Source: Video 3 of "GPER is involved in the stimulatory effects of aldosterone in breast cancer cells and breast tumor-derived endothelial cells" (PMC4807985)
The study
The authors test whether and how the membrane receptor GPER takes part in responses to the hormone aldosterone, alongside the mineralcorticoid receptor, in SkBr3 breast cancer cells and in B-TEC, endothelial cells isolated from human breast carcinomas.

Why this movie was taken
It belongs to a pair of live B-TEC recordings used to look at cell motility, one with vehicle (ethanol is the aldosterone solvent) and one with 10 pM aldosterone. The number of distinct frames (about 61) fits the B-TEC recordings; the file order suggests this is the vehicle one, but the frames carry no treatment label, so the treatment is not certain. Single panel, greyscale transmitted-light view, no fluorescent marker described. Cells were at 70-80% confluence before being placed in medium with 2.5% charcoal-stripped serum, at 37°C and 5% CO2. One image every 10 min for 10 hours, shown at 10 frames per second; images may repeat in the file. Scale bar 100 µm.

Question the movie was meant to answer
How do individual B-TEC behave in this condition over 10 hours, in position, shape and edges?

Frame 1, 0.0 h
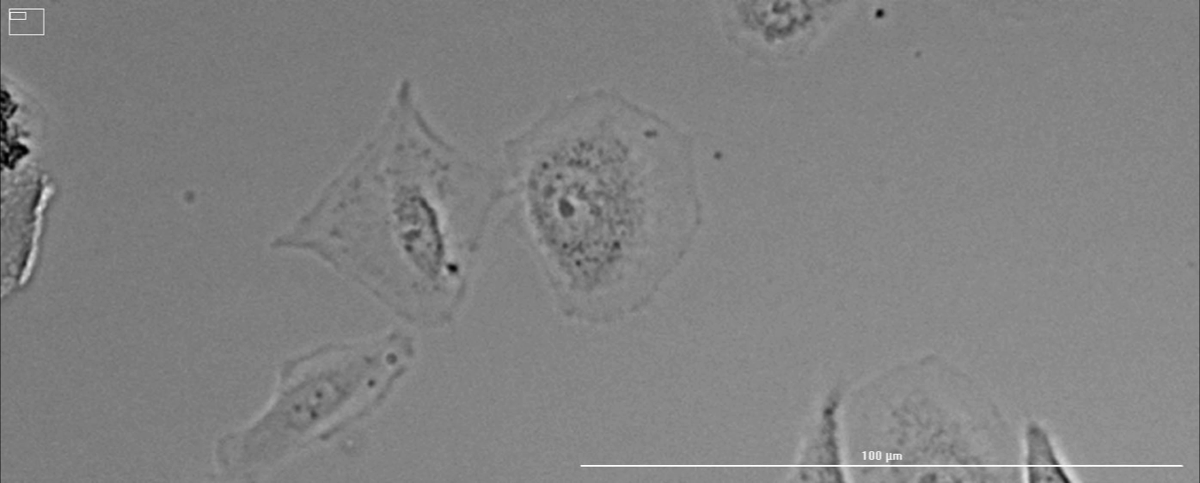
These tumour-derived endothelial cells (B-TEC) crawl by pushing out thin actin-driven lamellae, anchoring them through integrin adhesions, and pulling the body forward with myosin while the rear lets go. In other endothelial cells, Rac and Arp2/3 drive the protrusion and Rho-dependent contraction the retraction. The study asks whether aldosterone, through the mineralocorticoid receptor and GPER, shifts this balance. Charcoal stripping removes most serum steroids, so this recording, probably the vehicle one, should show the cells' own baseline motility.

At the start the cells are attached and spread, but in different shapes. One, about 30-40 µm across, has a thin lamella nearly all round a granular, organelle-rich centre, so it has no clear front. Its neighbour is stretched into a polygon with concave edges between pointed corners, as expected if tension is held at a few adhesion sites; the two appear to touch at a narrow bridge. Below them a spindle-shaped cell has a long axis but, from one frame, no known direction. At the lower border, a very flat cell lies between two dark, tapering processes, probably from neighbours, and its faint margin faces open substrate. This area is sparse, so the cells have room to move.

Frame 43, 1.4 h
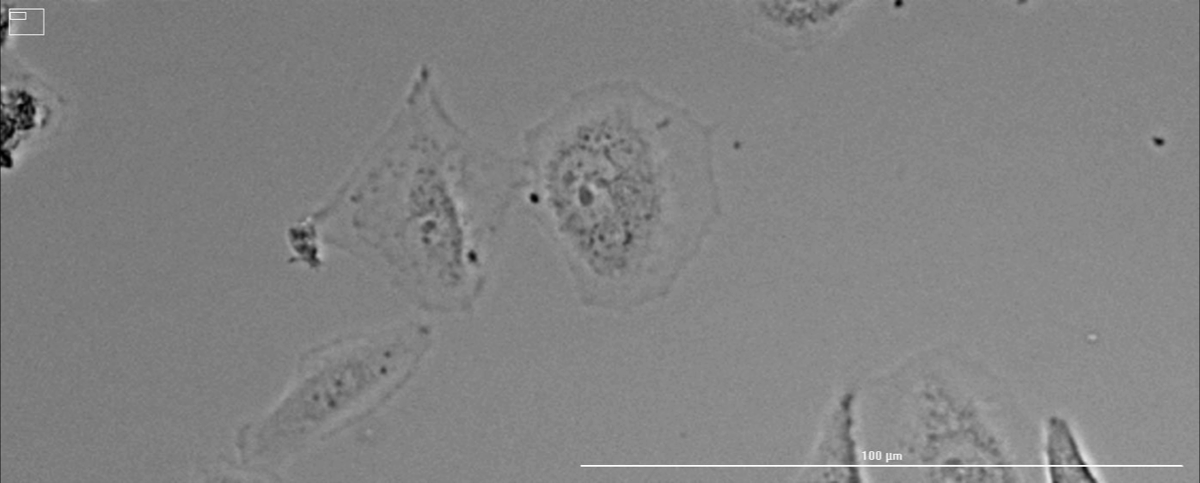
Over these 1.4 h the cells mostly hold position, so protrusion and retraction seem nearly balanced rather than organised into a dominant front. Measured against nearby particles, the round cell and its nucleus barely move; the common sideways shift is stage drift. Its lamella stays broad all round, as expected if Rac-type protrusion is not biased to one side. Its narrow bridge to the polygonal neighbour also persists.

The polygonal cell keeps its upper corner in place, probably on stable adhesions, while its nuclear region loses its dark rim and looks flatter, though focus may contribute. Its left corner holds until 1.1 h; at 1.4 h a clump sits there, probably arriving debris, so retraction cannot be judged. The spindle cell loses the large dark dot near its upper end by 0.2 h, probably a particle leaving its surface; the granule nearer its middle shifts only about 1 µm, so the cell shows small internal rearrangement without translocation.

At the left border, a sheet with a bright edge disappears by 0.2 h, suggesting detachment of a loosely held cell or remnant rather than crawling.

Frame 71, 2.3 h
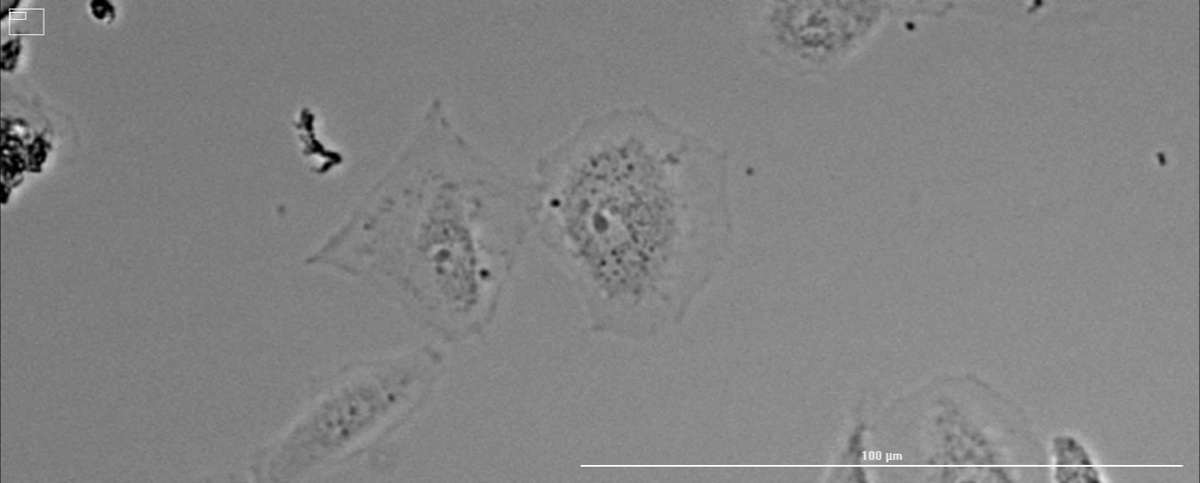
The round and polygonal cells still hold their ground: once the shared drift is subtracted, they and their nuclei shift by no more than about 1 µm in 0.9 h. The clump at the polygonal cell's left corner is gone by 1.7 h, exposing an intact point. It was therefore passing debris, and that corner never retracted. With the upper corner also fixed, tension is probably still carried by long-lived adhesions; the upper corner's fading dark outline may mean thinning or a focus change.

The cell surfaces are less still than the cell positions. A particle at the bridge between the two cells moves about 3-4 µm along the contact, over several frames, while both nuclei stay put. If it is attached to a membrane, actin flow or edge remodelling could be carrying it, but it may simply be sliding. The round cell keeps a lamella all round, without a front. The spindle cell keeps its upper end; its lower end is partly out of view.

The tapering cell to the right of the flat cell changes shape: by 2.0 h its pointed tip is blunter and folds cross its body, so it may be losing its stretched form. A dark, curled clump about 10 µm long settles above the polygonal cell by 2.3 h, probably debris.

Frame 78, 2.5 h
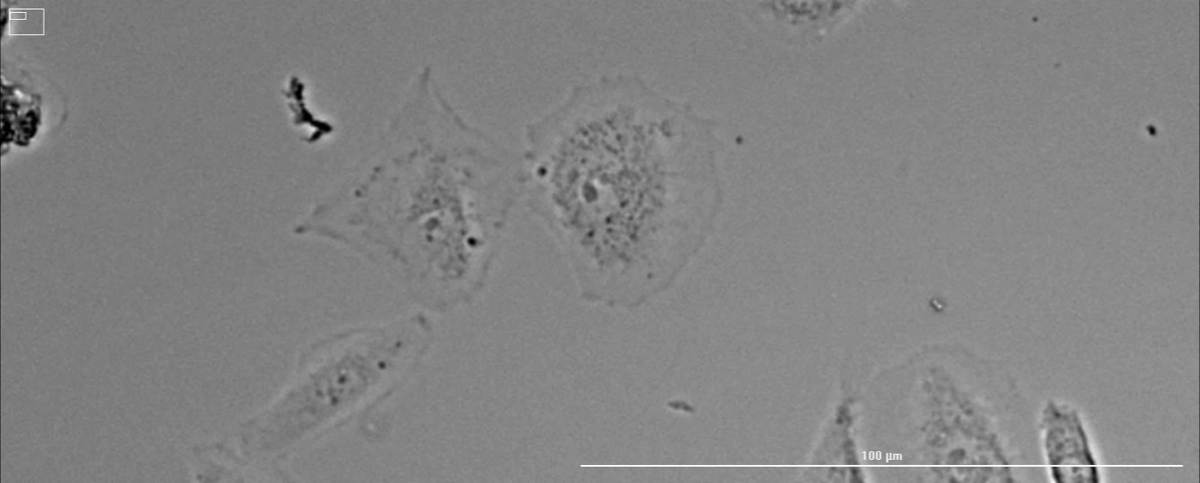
The round and polygonal cells stay anchored over what is only one new 10-min step, since the first two images are identical. The roughly 5 µm jump is shared by cells and nearby particles, so it is a stage shift rather than migration. With it subtracted, the two cells, their nuclei and the polygonal cell's two corners move less than about 1 µm, which suggests the same adhesions are still carrying the load. The round cell keeps its lamella and its narrow bridge to the neighbour. The particle at that bridge now moves with the round cell, so its earlier slide along the contact has paused; steady carriage by membrane or actin flow is therefore less supported.

The shift brings more of the spindle cell's lower end into view, where it splays into a thin, ragged foot or meets another cell. It also shows that the cell to the right of the flat cell is no longer a clean taper: its sides are steeper and its tip is blunt, so it is probably contracting while still attached.

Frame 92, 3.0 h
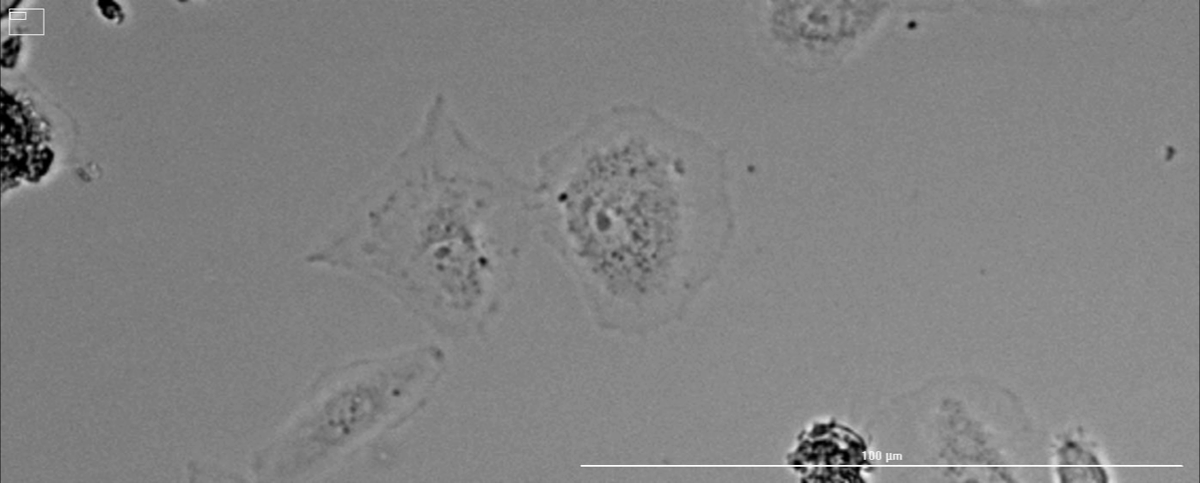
While the round and polygonal cells stay anchored, a neighbour to the right of the flat cell begins to round up. Its outline, a long taper earlier, becomes a blunt, dark-edged dome, and by 2.7 h several small bodies about 1 µm across lie just outside its tip. These could be blebs, or membrane left on retraction fibres as the tip pulls in. Contraction after partial loss of adhesion would give this shape, as would entry into mitosis or early death; in other cells, partial adhesion loss alone can drive rounding [PMC10165398].

Once the roughly 5 µm stage shift is subtracted, the round and polygonal nuclei and the polygonal cell's two corners hold to within about 1 µm, so balanced edge activity, not directed crawling, still fits them. The round cell's upper margin loses some of its small teeth, probably local lamella remodelling, though focus may contribute. The bridge particle has resumed moving, by 1-2 µm toward the round cell's granular centre, much more slowly than typical lamellipodial actin flow.

A dark, jagged clump appears by 2.7 h over the left tapering process and then shifts about 5 µm relative to the cells, so it is probably a loose dead cell or aggregate rather than the neighbour rounding up. The curled clump near the polygonal cell is gone by 3.0 h.

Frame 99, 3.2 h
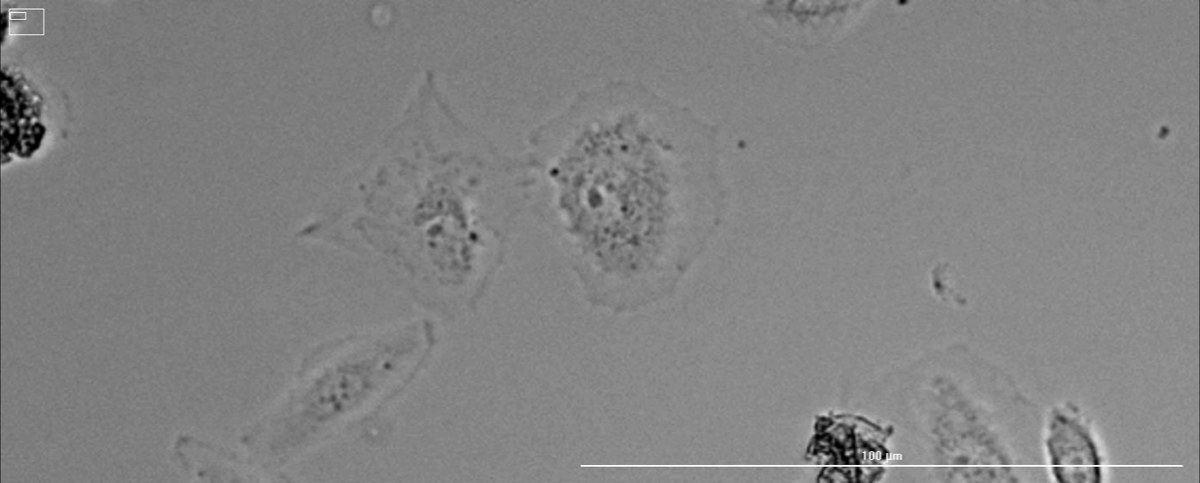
The neighbour to the right of the flat cell keeps contracting while the other cells stay anchored over what is probably one 10-min step. Its outline is compact and dark-edged, its sides now curve inward at the far end, and the small bodies still lie outside its tip, as expected for rounding on a shrinking adhesive base.

With the roughly 4 µm stage shift subtracted, the round and polygonal nuclei, the polygonal cell's corners and the bridge particle stay within about 1 µm. The particle has therefore paused again, which fits intermittent sliding or tugging better than steady inward flow.

At the left border, dark granular material lies behind a thin, steady lamella. The dark part has changed outline repeatedly since the start while the lamella kept its place, so this is probably a flat, attached cell carrying a loose aggregate rather than one dense cell. The small body at its edge disappears, leaving only a speck; it probably floated off, though retraction of a small protrusion cannot be excluded.

The jagged clump near the lower border moves another 4-5 µm relative to the cells, supporting loose material.

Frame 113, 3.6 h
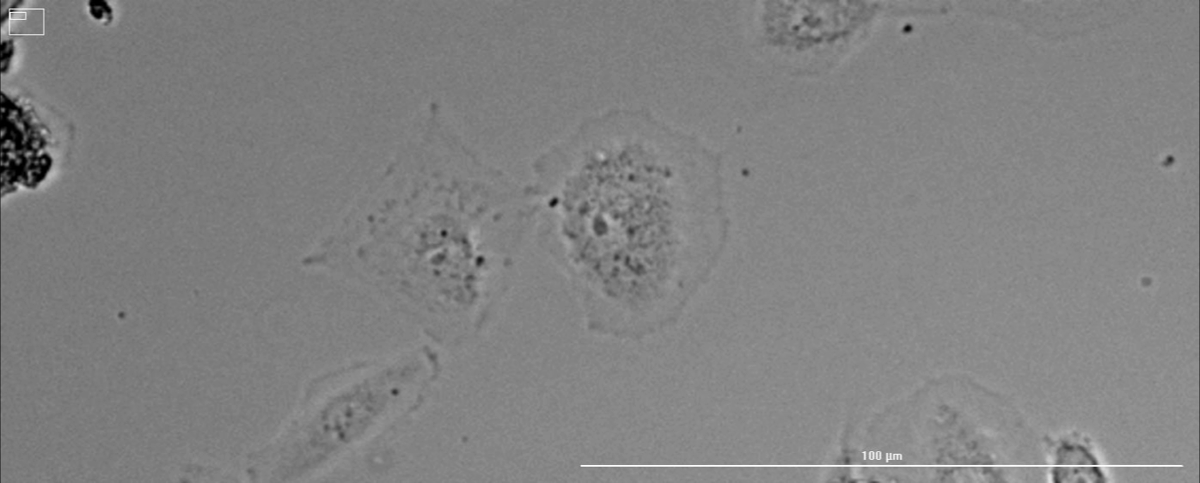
Two neighbours beside the flat cell withdraw while the round and polygonal cells remain anchored. The cell on the right becomes an oval: at 3.4 h its dark rim curves in on both sides at the far end, which still lies at the edge of view, and small bodies remain outside its former tip. On the left, the jagged clump uncovers the tapering process, whose dark tip lies about 3 µm farther back than before the clump arrived, with a faint thread where the tip had been. That thread is probably a retraction fibre, so tension is pulling the process off its adhesions.

After subtracting the roughly 5 µm stage shift shared with loose particles, the round and polygonal nuclei and the polygonal cell's two corners stay within about 1 µm. The upper corner looks sharp at 3.4 h and paler at 3.6 h without retracting, which favours a focus or thickness change over adhesion release. The bridge particle makes no inward progress, further weakening the idea of steady surface flow.

The left-border cell holds its thin lamella. A dark speck low on that margin is gone by 3.4 h, while a darker stretch higher up persists; this could be a small fold flattening, or debris leaving. The jagged clump is mostly out of view by 3.6 h, and the process beneath it remains, confirming that they are separate.

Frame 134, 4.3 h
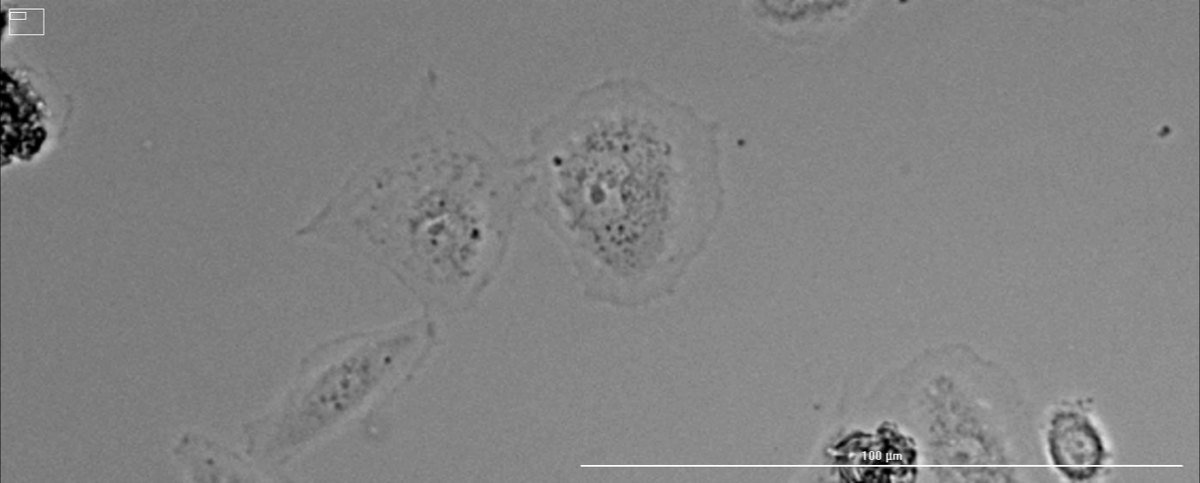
The neighbour to the right of the flat cell has finished rounding: at 4.3 h it is a closed, bright-rimmed oval, about 9 by 12 µm, where a longer tapering cell had been. Small bodies remain outside its former tip, probably blebs or membrane left behind. A nucleus-like zone with dark spots is still visible inside, which favours contraction of an interphase cell over mitosis, though this view cannot settle it. The left tapering process also keeps shortening, by another 1-2 µm by 4.1 h, with a thread left ahead of it.

The round and polygonal cells do not share this response. They and the substrate particles share a net stage shift of about 5 µm; beyond this, their nuclei, the round cell's lamella and the polygonal cell's two corners hold within about 1 µm. The left-border cell also keeps its lamella.

The bridge particle creeps about 2 µm along the upper-left margin of the round cell's granular centre, over successive frames and with the nucleus still. This slow path runs around the centre rather than into it, so local membrane or cortical tugging, or simple sliding, remains likelier than inward actin flow.

The jagged clump reappears beside the flat cell, so it had been cropped rather than carried away and may be tethered there.

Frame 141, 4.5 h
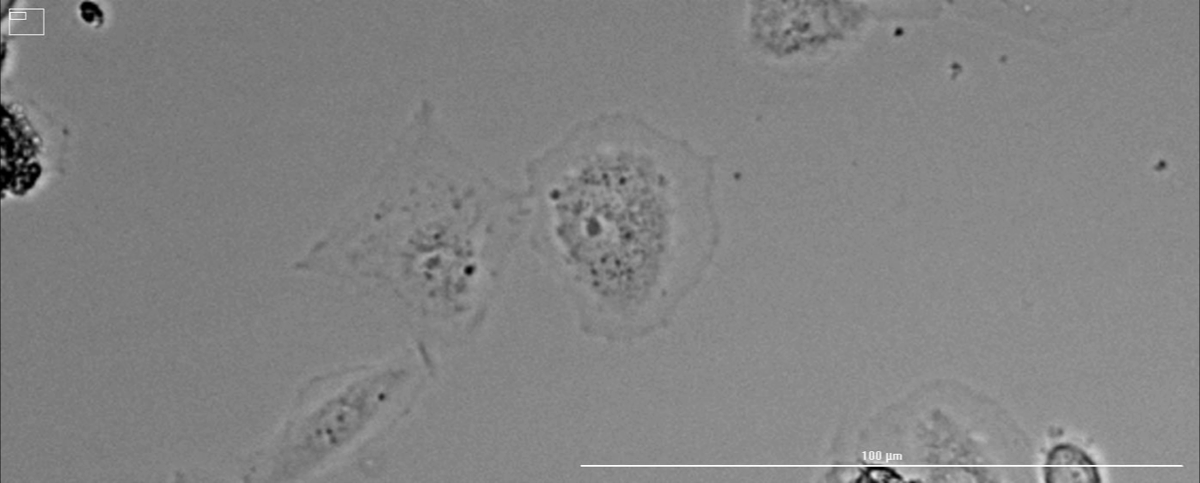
The resident B-TEC remain anchored, so local edge remodelling still does not become translocation. After subtracting the roughly 6 µm stage shift shared with substrate particles, the round and polygonal nuclei, the round cell's lamella and the polygonal cell's corners hold within about 1 µm. The bridge particle pauses again, consistent with intermittent tugging or sliding.

The dense left-border cell also stays put, but the dark stretch of its thin margin fades, leaving a compact speck near its former upper end. A small ruffle or fold may have flattened there, though focus or an arriving particle could give the same look; the cell as a whole does not retract.

Small bodies beside the oval cell shift about 3-4 µm along its upper margin. They could be loose debris or surface blebs, so this does not show spreading. The stage shift reveals more of a granule-rich neighbour at the upper border; its greater visible area is not growth.

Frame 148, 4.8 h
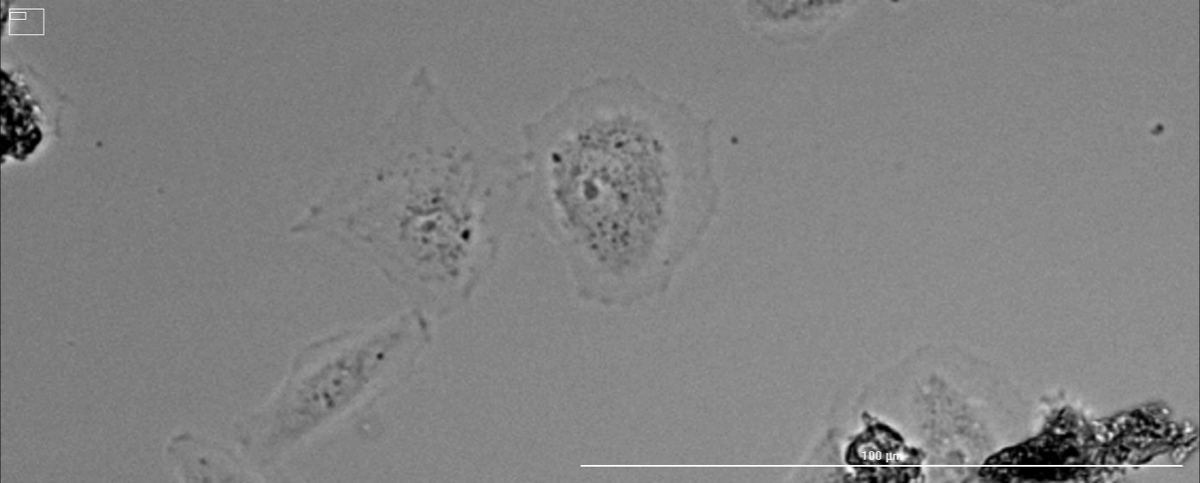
The round and polygonal cells stay anchored while a large, dark, granular mass, at least 35 µm long, comes to lie where the oval cell sat. The mass covers ground that was empty at 4.5 h, so the roughly 6 µm stage shift did not simply uncover it. It has far more material than a 9 by 12 µm cell could supply, so it is probably a drifting aggregate of dead cells or debris. The small bodies outside the oval cell's tip are still visible, but that cell's fate is hidden, and collapse of a neighbour out of view cannot be excluded.

With the shift subtracted, the round and polygonal nuclei and the polygonal cell's corners hold within about 1 µm. The jagged clump now moves with the flat cell, supporting tethering. A granular body with its own thin margin below the spindle cell's lower end now favours a neighbouring cell there over a splayed foot.

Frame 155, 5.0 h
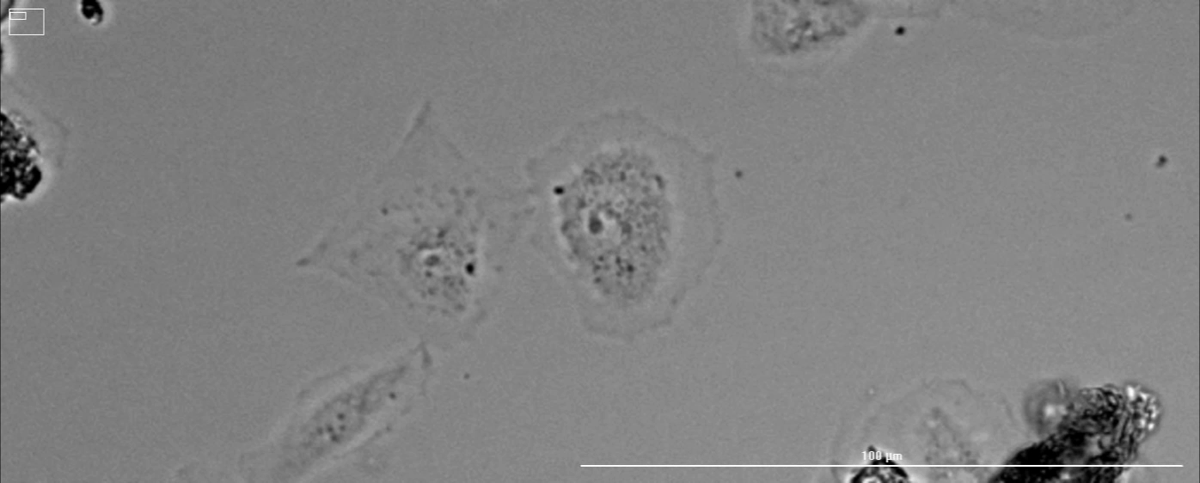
The resident B-TEC stay anchored through what is effectively one 10-min step, while the dark granular mass beside the flat cell changes form quickly. Cells and substrate particles share a stage shift of about 5.6 µm; the mass instead lies about 8 µm higher relative to the cells, its far end drawn in and turned upward. Such bulk motion, without a thin lamella, fits a loosely held aggregate tipping or rolling better than crawling. A pale, smooth, rounded body about 8-10 µm across now shows on its flank. It could be a swollen dying cell, a large bleb or the oval cell, and one view cannot decide.

The round and polygonal nuclei, the polygonal cell's corners, the bridge particle and the jagged clump on the flat cell all follow the shift to within about 1 µm. The flat upper neighbour's broad, thin margin, brought back into view by the shift, lies close to where it was at 4.5 h, so that cell has not visibly spread or retracted.

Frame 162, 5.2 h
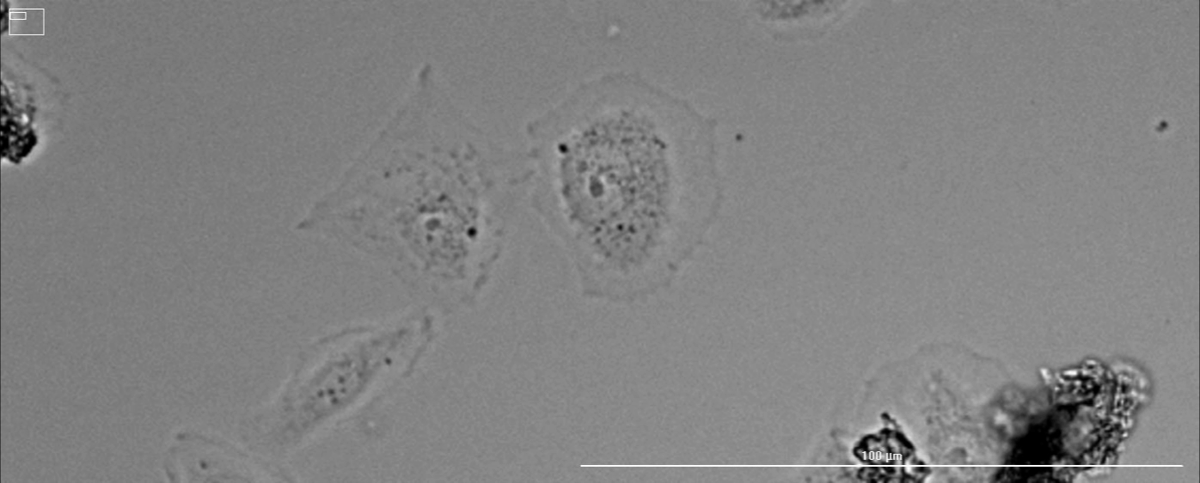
The resident B-TEC remain anchored while the dark mass beside the flat cell keeps reorganising. Beyond the roughly 6 µm stage shift shared with substrate particles, the round and polygonal nuclei and the polygonal cell's two corners stay within about 1 µm, so their adhesions still resist traction. The polygonal cell's margin facing the spindle cell and the spindle's flanks look clearer; slight lamella extension is possible, but granules also sharpen, so focus may explain it.

The pale body on the mass moves about 6 µm toward the flat cell and about as far down, and blurs over its edge, while the upper end of the mass folds differently. This supports a tipping, loosely held aggregate with the pale body attached; the flat cell's visible margin does not retract. The jagged clump's tip shifts about 2 µm, so its tether probably allows rocking.

The bridge particle resumes its intermittent creep, by about 1 µm along the granular centre's edge. Below the spindle, a distinct thin margin strengthens the reading of a separate neighbour.

